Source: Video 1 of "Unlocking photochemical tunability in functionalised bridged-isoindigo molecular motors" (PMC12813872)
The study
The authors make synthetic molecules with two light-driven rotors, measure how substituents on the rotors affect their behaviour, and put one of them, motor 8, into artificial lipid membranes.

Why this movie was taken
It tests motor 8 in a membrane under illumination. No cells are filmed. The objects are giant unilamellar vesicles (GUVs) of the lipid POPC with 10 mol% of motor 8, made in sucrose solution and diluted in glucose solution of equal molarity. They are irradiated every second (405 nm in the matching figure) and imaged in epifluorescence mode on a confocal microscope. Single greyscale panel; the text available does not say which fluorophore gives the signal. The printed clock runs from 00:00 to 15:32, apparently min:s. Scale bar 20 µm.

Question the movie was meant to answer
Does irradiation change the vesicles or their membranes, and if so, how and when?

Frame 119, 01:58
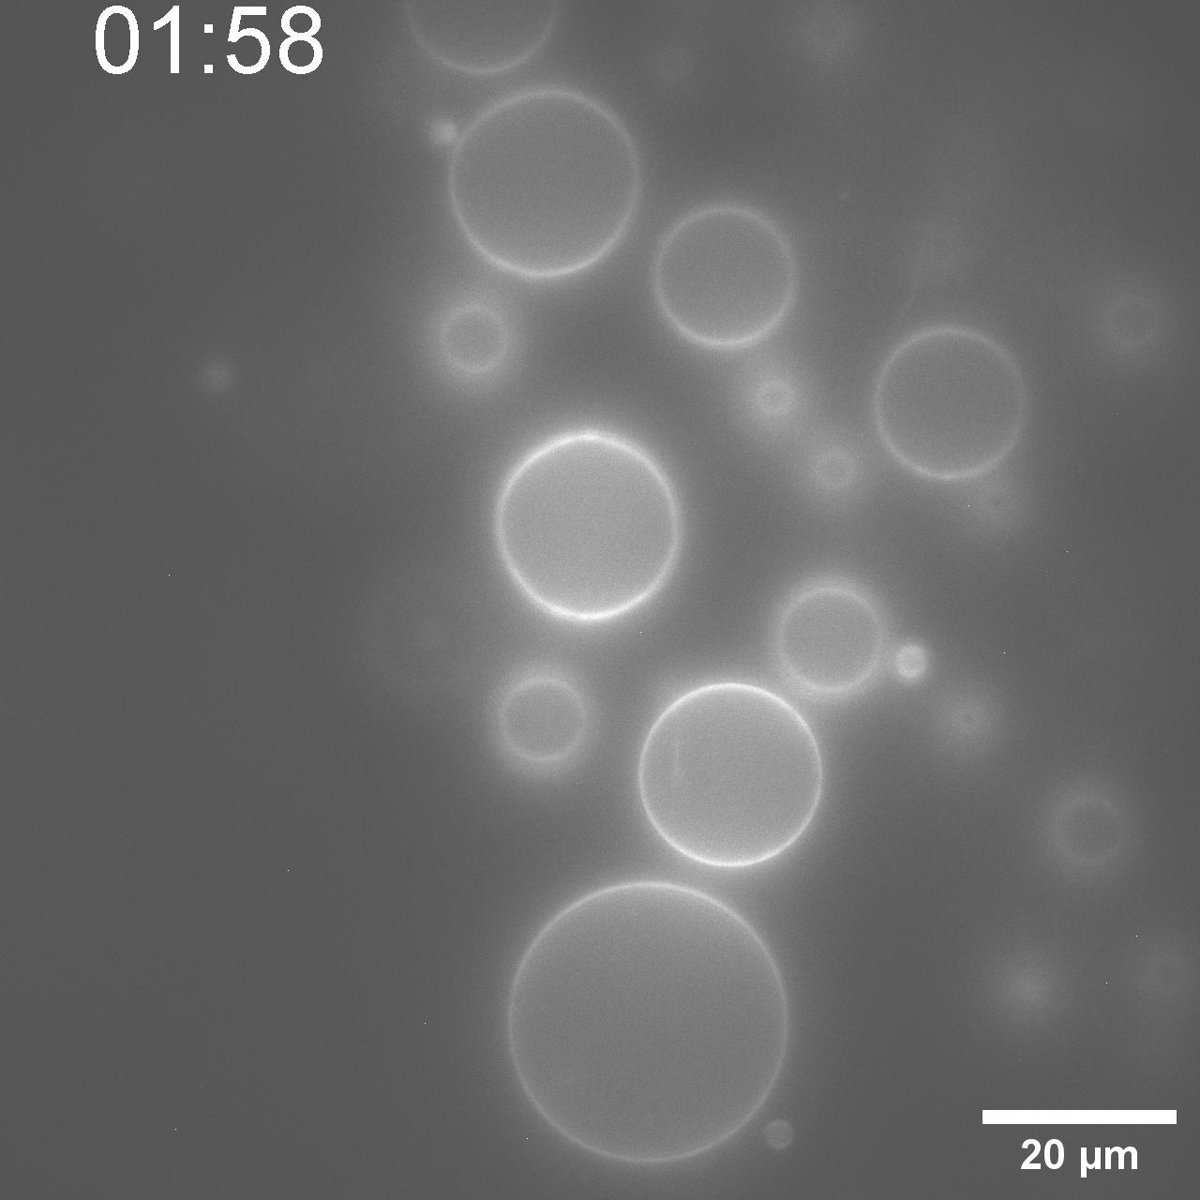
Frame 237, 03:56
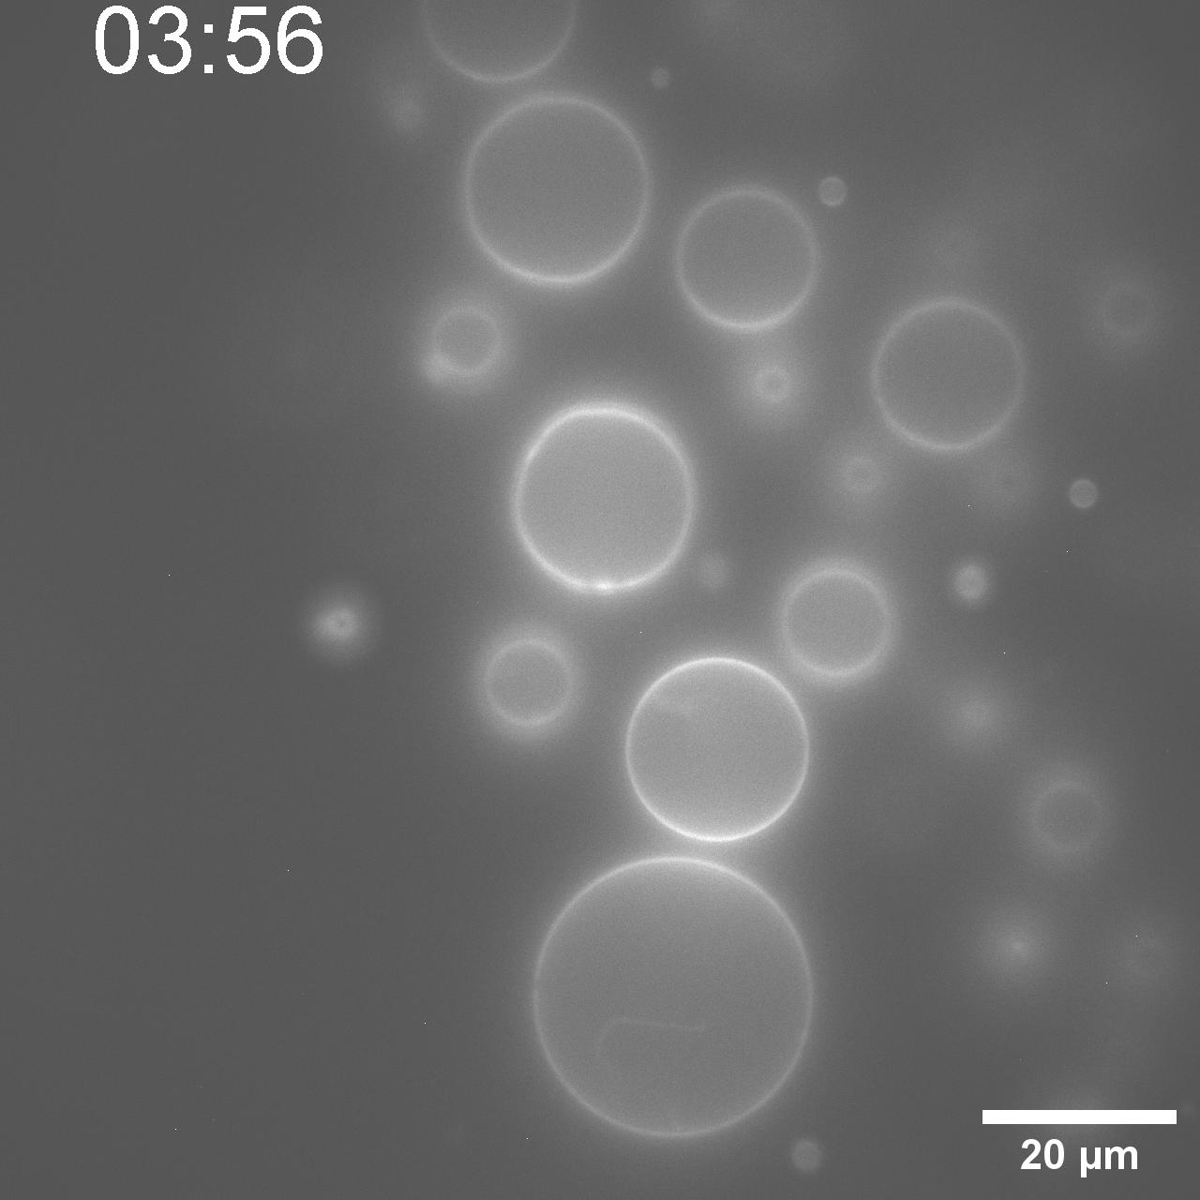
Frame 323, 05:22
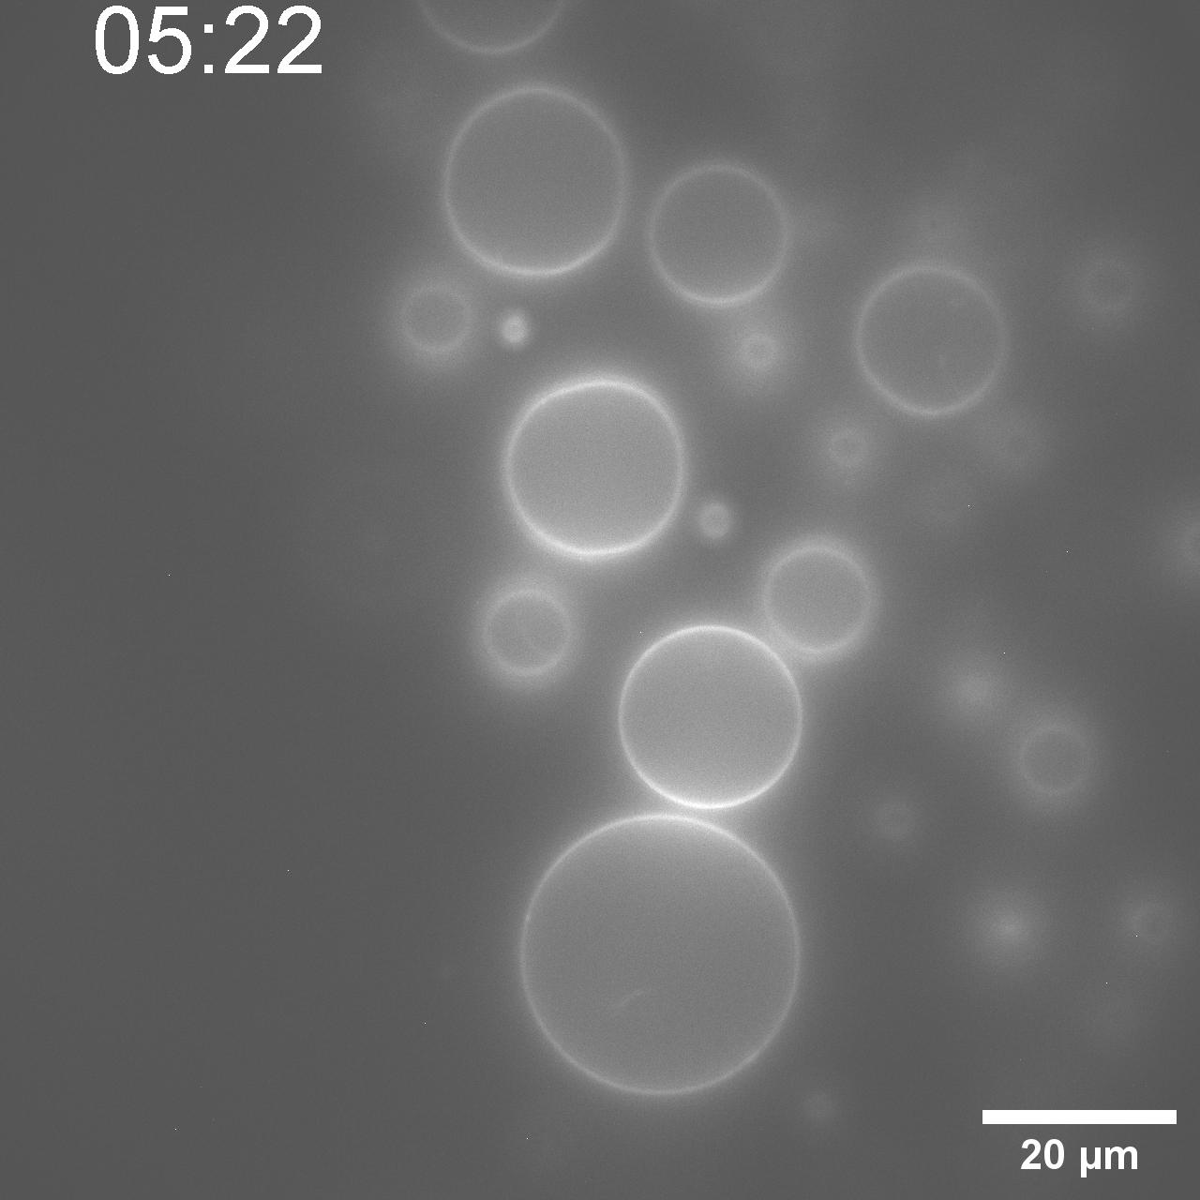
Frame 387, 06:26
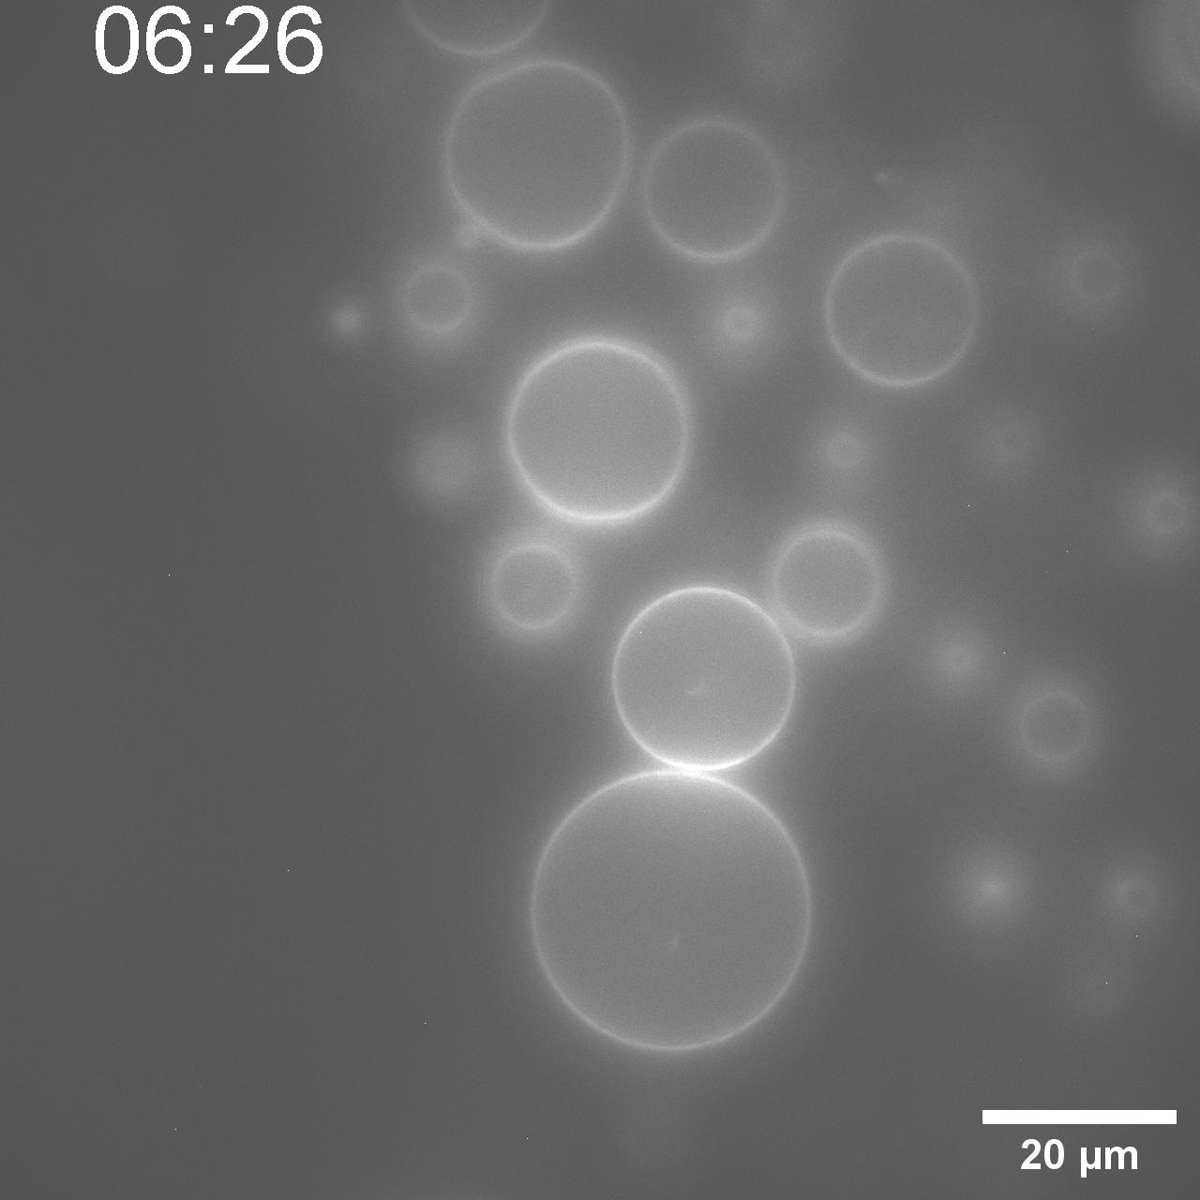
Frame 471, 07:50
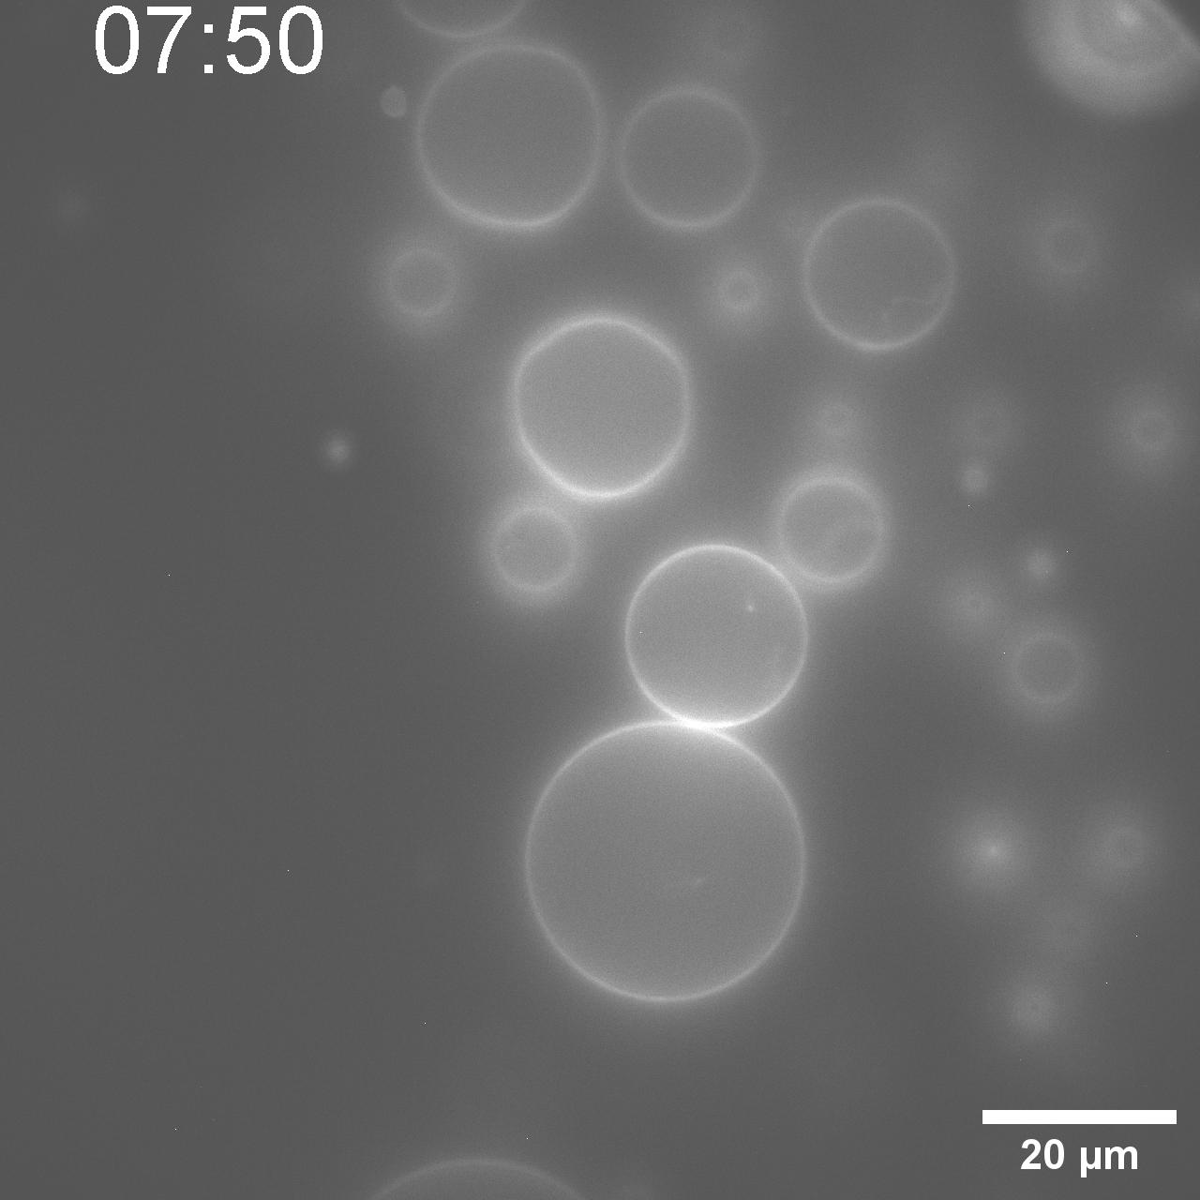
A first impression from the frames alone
Spare membrane area builds slowly, then vanishes within seconds as an inward tubule loops into the lumen. Seen: undulation rises over minutes to about 0.9% of the radius while the outline narrows. Between about 05:42 and 05:56 the rim-linked strand becomes a large loop, undulation drops to about 0.25% and the width recovers. A strand was already present from 05:08 without tightening the membrane, so having a tubule is not enough. Inference: uptake looks like a threshold event (nucleation then runaway growth), not continuous buffering. Recovery of width in seconds argues against volume loss. The cause could be area gain from motor 8 or lipid oxidation; the movie has no dark or motor-free control.

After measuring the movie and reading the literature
Floppy lit vesicles turn taut within seconds
Under light, 3 of 8 tracked artificial vesicles carrying a molecular motor loosened and then pulled taut within seconds at different moments, all three with a thin inward membrane strand already visible, while two loose vesicles without a visible strand stayed loose.

What could not be tested comes first: no movie is dark or motor-free, and strand length could not be measured, so cause and threshold remain inference.

The jump is real. The 15 µm vesicle loosens from the start: undulation rises from 0.52% to about 0.96% of the radius by 05:00-05:30, while its outline narrows by about 1.2%. Between frames 353 and 355 the radius rises 1.4% and undulation falls to 0.43%, best fitted by a step of at most 2 s. It stays low for six minutes. Neighbours show no comparable drop, and blur cannot reproduce the narrowing.

In all, 3 of 8 tracked vesicles jump. A brighter one in the same movie falls from 0.80% to 0.15% at frames 103-109. The single vesicle of the other movie loosens for 12 minutes, then becomes taut within 3-6 s at 14:19-14:25. Each has its own time, which argues against a lamp, bath or stage event. The narrowing is absent in the other movie.

A comparison run at the end is informative. Of five vesicles loose for minutes, the three with a visible strand jumped; the two without stayed loose in every frame sampled. That fits strands as the route for surplus membrane, though the numbers are tiny. That a strand is not enough is clearest in the other movie, where one is visible for 11 minutes while slack builds.

Several results cut against a runaway threshold. In the named vesicle the loop is long by frames 351-353, before tightening, but the automatic strand signal does not step there (p = 0.6). It rises in the bright vesicle, whose strand was already long, and only suggestively in the other movie (p = 0.09). The largest vesicle grew a long strand while taut, with no slack phase, then loosened with the strand present; the bright one also loosened again. By inference the area shed is tiny, about a micrometre of thin tubule, so the loop cannot show where it went. Hidden buds or a very small volume change remain possible.

The paper reports fluctuations, tubules and area expansion but considers only onset time. Figs 6c and S48 bracket the other movie's drop without mentioning it, and suggest that this movie is probably Video 2. The nearest known result is undulations ironing out as surplus folds inward after osmotic deflation (PMC10859933). What is left as new is the delay beside an existing strand and the seconds-long switch under steady light: a new case of a known kind.

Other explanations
1. Focus shift or blur: <3%. Neighbours show no drop at 355, the blur test is too small, and refocus-like jumps in rim contrast in the other movie (~155, ~435) give no step in undulation.
2. Area lost another way (pinching-off, buds or a second tubule outside the focal plane): about 20%. Not excluded; same tension reading.
3. Adhesion or spreading on the glass: about 8%. Frame-to-frame movement continues after the step (other movie 5.8 before, 7.6 px after; main 2.4 vs 2.6 px), but motion relative to the neighbour fell (3.4 to 2.0 px), so the test is weak.
4. Small water influx: about 7%. Roughly 0.1% of volume would suffice (inference), so 'recovery of width argues against volume loss' excludes only a large change. Against it: shared bath, unsynchronised steps.
5. Purely continuous buffering: fits 'big' (strand grows while taut) and the period after the jump in med15 and the other movie; does not fit the minutes of slack beside a strand in the other movie.
Motor-driven area gain versus photo-oxidation cannot be separated. The 1.4% narrowing is too large for fluctuation averaging (inference); out-of-plane elongation or an off-equator slice is possible.

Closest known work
Nearest: PMC10859933 (opened): osmotically deflated POPC vesicles fluctuate strongly, then undulations 'iron out' within tens of seconds as surplus area folds into inward spherical buds. Same: fluctuation loss coupled to inward storage. Left as new: minutes-long build-up under light, a step of <=2-6 s, a strand already present beforehand, vesicle-specific timing (3 of 8 vesicles).
PMC6081385 (opened): inward nanotubes grow during slow deflation and store the excess; vesicles with inward structures look tense. Differs: preset leaflet asymmetry, no delayed step in the passages read.
PMC6096984 (opened): light-driven area gain, outward budding in 4-15 s; azobenzene.
PMC11481189 (opened): photo-oxidation fluctuations that vanish in about a second, then tubules and rupture.
PMC10625111 (opened): azo-lipid area gain, outward tubulation; long-UV tubulation attributed to photo-oxidation.
PMC8564416 (opened): luminal nanotubes as tension-recruited reservoirs.
PMC11841041 (opened): motor-lipid vesicles, no fluctuations, explosion.
The authors' earlier motor/GUV papers (refs 56, 57) were not found in the searches, so not checked.

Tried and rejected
- Display or focus artefact: rejected.
- Ridge index: separates strand from no strand, insensitive to length. Skeleton length counter: zero for visible strands, discarded. Background-subtracted strand excess: qualitative; in 'big' it is confounded by the lumen gradient (92 at the start with no visible strand), so that strand was judged by eye.
- First tracker lost contours after the stage jump (723-729): discarded, re-seeded. med15 after ~865 is contaminated by debris, not used.
- Search for steps elsewhere: only brightM. upL and brightL never jump and show no strand. brightM loosens again; 'big' shows the reverse at ~365.
- A general threshold before tubule growth: rejected, because 'big' grows its strand at 0.16-0.17% undulation.
- Undulation spikes in upM (~424, ~630) and in the other movie (~920-945, ~1110) coincide with poor or missing fits and were ignored.

